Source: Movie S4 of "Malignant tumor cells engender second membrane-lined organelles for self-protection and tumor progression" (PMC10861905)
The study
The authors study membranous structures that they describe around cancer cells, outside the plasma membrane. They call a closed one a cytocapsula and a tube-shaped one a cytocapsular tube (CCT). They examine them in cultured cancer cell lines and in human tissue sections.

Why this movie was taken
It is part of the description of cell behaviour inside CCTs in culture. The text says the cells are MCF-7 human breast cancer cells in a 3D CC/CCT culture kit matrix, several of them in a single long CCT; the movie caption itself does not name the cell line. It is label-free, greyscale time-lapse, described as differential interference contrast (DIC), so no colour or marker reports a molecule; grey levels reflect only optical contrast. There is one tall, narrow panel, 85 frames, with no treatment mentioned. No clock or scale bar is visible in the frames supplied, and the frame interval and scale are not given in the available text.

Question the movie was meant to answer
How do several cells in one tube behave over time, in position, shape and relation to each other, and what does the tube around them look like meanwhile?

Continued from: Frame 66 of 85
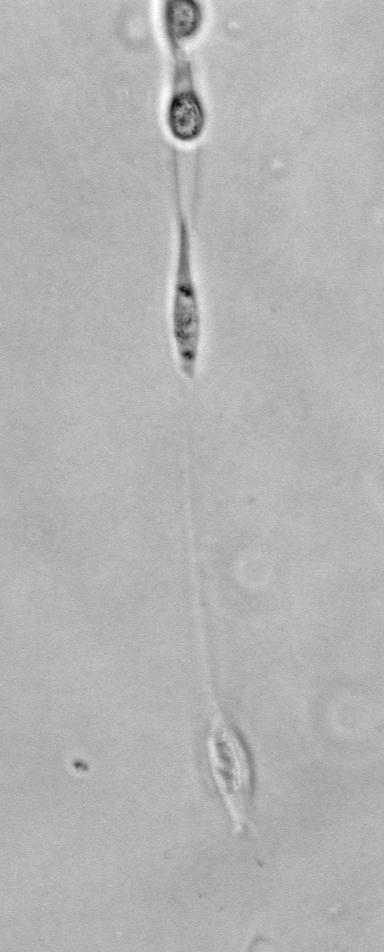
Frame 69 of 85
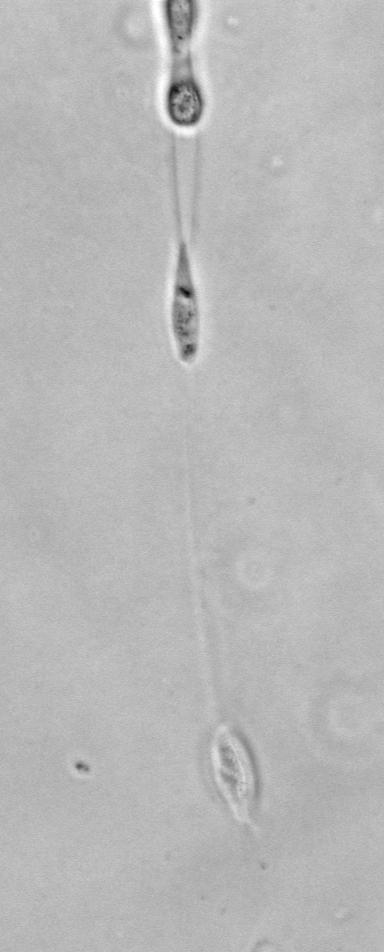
The first and second cells are meeting again. The first drives its rounded end into a granule-containing taper while the second keeps advancing behind its prongs, and the clear gap darkens into an almost continuous junction. The tips probably touch or overlap, so the earlier separation did not prevent renewed approach, though adhesion cannot be seen.

The third cell now shortens from both ends. Its rear draws in steadily, then its front snaps back in one quick step, while the dark spot near its front barely moves. Probably the front lost its grip while contraction continued, which qualifies my view that the original front was being reinforced. The paired lines remain apart where the narrow tip had been, and their meeting point retreats with it, so that convergence follows the cell rather than being a fixed constriction.

The fourth cell withdraws further from the strand and shifts slightly away, as its fork narrows to a single fine tip. The strand stays put, so it does not depend on that process.

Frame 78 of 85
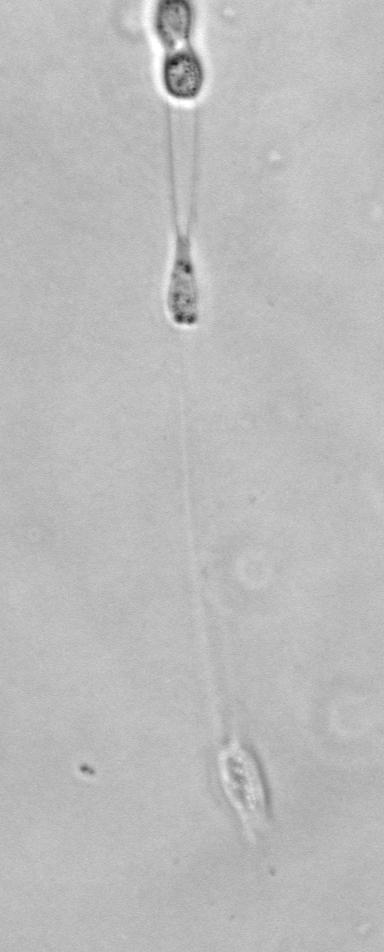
The first and second cells are packing together again. The second keeps advancing, and the first's taper fills out into a rounded end, so their junction shortens to a brief neck and then a bright, pinched boundary. This repeats the earlier encounter: contraction probably pushes cytoplasm into both blocked fronts. The visible constriction suggests two separate cells pressed together, though it cannot show junctions.

The third cell finishes losing its front before it recovers. The tip keeps withdrawing until about frame 73, at least as far again as its first quick step, and becomes a blunt stub while the rear draws in. A granule-poor protrusion then regrows, first along one line and then across to the other, to about where the tip lay at frame 69 but short of its earlier furthest reach, and the body follows. Grip was probably lost and regained without reversal. Its dark spots break into smaller granules, fitting vesicle clusters that loosen.

Where the tip had been, the paired lines remain and spread apart by up to about half, then converge again as the new tip arrives. The narrowing therefore follows the cell, as if it pulls a pliable wall inward and the wall springs back; lines that persist without the tip are unlikely to be just its prongs.

The fourth cell creeps slightly farther away, beyond the shift of nearby debris. It briefly withdraws both processes into a rounder body, then sends out a new one at each end, so its bipolar probing restarts.

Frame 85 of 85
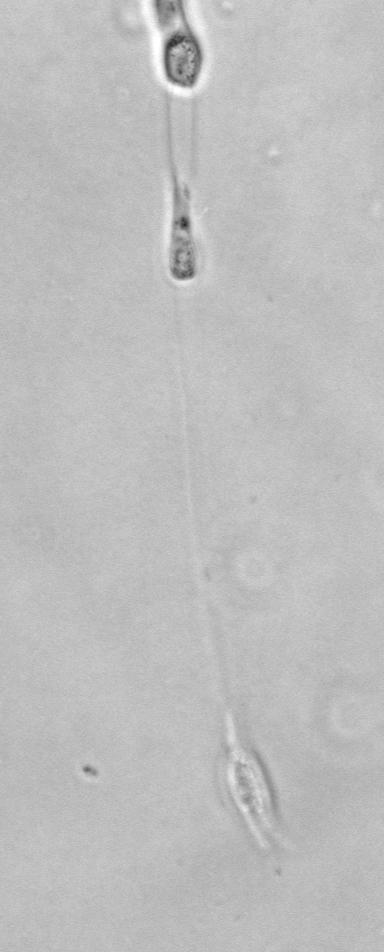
The third cell is migrating strongly again: its front and rear advance almost together, several times farther than the second cell, so the gap between them shrinks by more than a quarter. Its front cycles between notched and filled, ending with one side along a wall line and a separate granular prong beside it, probably renewed actin-driven probing. Its forward granules compact again, and the lines still converge where the front reaches them.

The first cell narrows and moves out of the field, while the second follows slowly, becoming angular with a thin process along one side. Their boundary lengthens into a brighter gap, suggesting that the packed contact is loosening, though complete separation is not visible.

The fourth cell lengthens at both ends and forks away from the strand. Most of its body shift matches nearby debris, so it remains bipolar without clear migration.

Overall, these cells move, reverse and meet independently, while the paired lines outlast their passage. That fits a persistent, perhaps pliable tube, but cannot exclude a matrix track.

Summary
Three cells crawl in file between faint paired lines, which the authors interpret as tube walls, while a fourth moves off the other way. Actin-driven protrusion at the front and contraction at the rear probably drive them. No interval is given, so times are frame numbers. In frames 1-19, the first three cells advance toward their tapered ends at different speeds; the fourth draws in its processes and extends one in the opposite direction. By frame 23 the first cell has reversed, and it meets the second head-on around frame 34. They pack together until about frame 47, then separate by frame 52. The first turns back by frame 66, meets the second again around frame 69, and their contact is loosening by frame 85. The third keeps a net forward course despite growing and withdrawing a tail (frames 47-69) and losing its front (frames 68-73). The fourth backs away by more than half its starting body length by frame 37, then mostly probes at both ends. The lines stay open ahead of the third cell.

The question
The movie answers the behaviour part clearly. Cells share one path but move independently: they change speed, reverse, shift between tapered, rounded and spindle shapes, and meet and part without visible fusion. It only partly answers what surrounds them. Between the second and third cells, paired lines stay visible throughout. Beside the strand near the fourth cell, a fainter partner line runs at about the same spacing as the pair ahead, so the path probably reaches that cell. Immediately behind the third cell, where the pair was open in frame 1, mainly one thin line is clear by frame 85; narrowing, focus or lost contrast could explain this. An enclosing membrane remains unproven, and a matrix track or retraction fibres remain possible.

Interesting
First, head-on contact is followed by packing, delayed separation and renewed approach. In neural crest cells, E-cadherin favours staying in contact and suppresses contact inhibition of locomotion (PMC4552721). Weak adhesion with delayed contact inhibition could fit here, but so could spontaneous turning: the fourth cell turns without visible contact, and a lone cell in the companion Movie S3 reverses repeatedly. The first cell's other turns began with its leading end outside the field. I am confident of the sequence, not the cause. Many scored encounters against lone-cell turning, with E-cadherin blocking, would test it.

Second, the lines converge wherever the third cell's front reaches, spread when it retracts, and narrow again when it returns (frames 66-80). Because they persist without the tip, pulling on pliable walls is more likely than prongs resembling walls. Other cancer cells pull wide collagen tracks inward by up to about half (PMC9110550). I am fairly confident the convergence follows the cell. Separate labels for cell and candidate tube, with myosin inhibition, would test the cause.

Third, specks beside the upper file and those near the fourth cell move apart by about 7% of their separation, and a lower speck also shifts sideways along with the fourth cell. The cells may be stretching the matrix, or the gel may be relaxing. I have low confidence because few specks are visible. Embedded beads and cell-free gel controls would test this.

